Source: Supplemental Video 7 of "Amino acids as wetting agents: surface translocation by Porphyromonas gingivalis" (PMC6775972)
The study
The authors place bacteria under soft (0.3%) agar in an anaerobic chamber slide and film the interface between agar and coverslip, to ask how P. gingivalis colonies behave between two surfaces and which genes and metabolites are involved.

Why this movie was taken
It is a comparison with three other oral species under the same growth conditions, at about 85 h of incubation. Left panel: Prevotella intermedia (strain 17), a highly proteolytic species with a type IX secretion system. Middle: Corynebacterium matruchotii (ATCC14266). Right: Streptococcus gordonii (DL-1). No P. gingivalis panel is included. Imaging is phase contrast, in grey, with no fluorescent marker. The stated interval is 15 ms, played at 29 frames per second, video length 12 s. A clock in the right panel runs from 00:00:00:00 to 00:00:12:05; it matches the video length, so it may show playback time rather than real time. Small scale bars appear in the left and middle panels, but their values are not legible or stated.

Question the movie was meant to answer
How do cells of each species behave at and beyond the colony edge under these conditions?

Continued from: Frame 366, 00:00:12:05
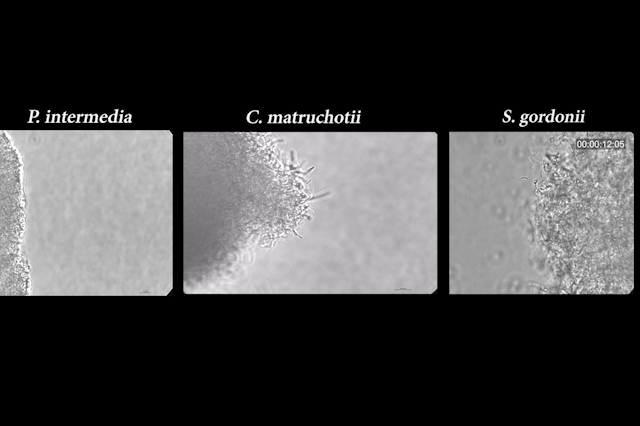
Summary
No cell leaves any of the three colonies between 00:00:00:00 and 00:00:12:05, but the three panels carry different evidence. *Streptococcus gordonii* is seen live and moves in place: a short curved chain ahead of its border sways sideways by almost half a cell width and returns, the end cell of a hooked chain tilts or changes focus, and a group of linked cells at the border, near the edge of the field, shifts by about one cell width, mostly between 00:00:07:11 and 00:00:09:02. The fine grain of the mass also changes slowly, most near the border, while the looped chains and bright points keep their places. This fits thermal rocking of chains still held by the colony. *Corynebacterium matruchotii* keeps a bristling edge whose filaments hold their angles and reach, as expected of attached growth, but its clip lasts only about 2.4 s and repeats; the tone changes mark the restarts. *Prevotella intermedia* keeps a dense, smooth margin with no resolvable cells beyond it, but from about 00:00:02:28 its picture does not change at all, so it is effectively one image. The colony shapes record about 85 h of growth and attachment. What holds the cells is not shown.

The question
The movie answers partly. *S. gordonii* cells at the edge rock without travelling; compare 00:00:00:00, 00:00:04:23, 00:00:06:15, 00:00:09:02 and 00:00:11:09. *C. matruchotii* shows no movement during its short clip. For *P. intermedia*, only the lack of cells beyond the margin at about 85 h argues against migration; its unchanging picture cannot test gliding, so its type IX secretion system and proteolysis can be said only not to have scattered resolvable cells ahead. Real elapsed time is uncertain, since the *S. gordonii* picture renews only every five or six frames. Slow creeping, growth, cells out of focus and viability remain untested. There is no *P. gingivalis* panel, but the study's separate film of that species at about 85 h shows individual cells shifting at and beyond the edge.

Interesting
1. *S. gordonii* chains sway while staying put, and a faint line from the separate-looking chain toward the border suggests that it is still tethered (moderate confidence in tethering, low in any active pulling). Film faster at higher magnification with focal stacks, and compare living with killed cells and autolysin mutants.

2. *P. intermedia* has a much smoother margin than the other colonies. Strong cohesion could cause this, perhaps through the mannose-rich exopolysaccharide reported for this strain [PMC2633007], or short rods packed under agar pressure (moderate for cohesion, low for matrix). Record a live film, stain the exopolysaccharide, and compare strains making less of it.

3. One *C. matruchotii* filament reaches well beyond its neighbours, its outer part softly focused. It may be exploring new space by tip growth, slanting between agar and glass (moderate for growth, low for slant). Take focal stacks over hours and pulse-label new wall with fluorescent D-amino acids.

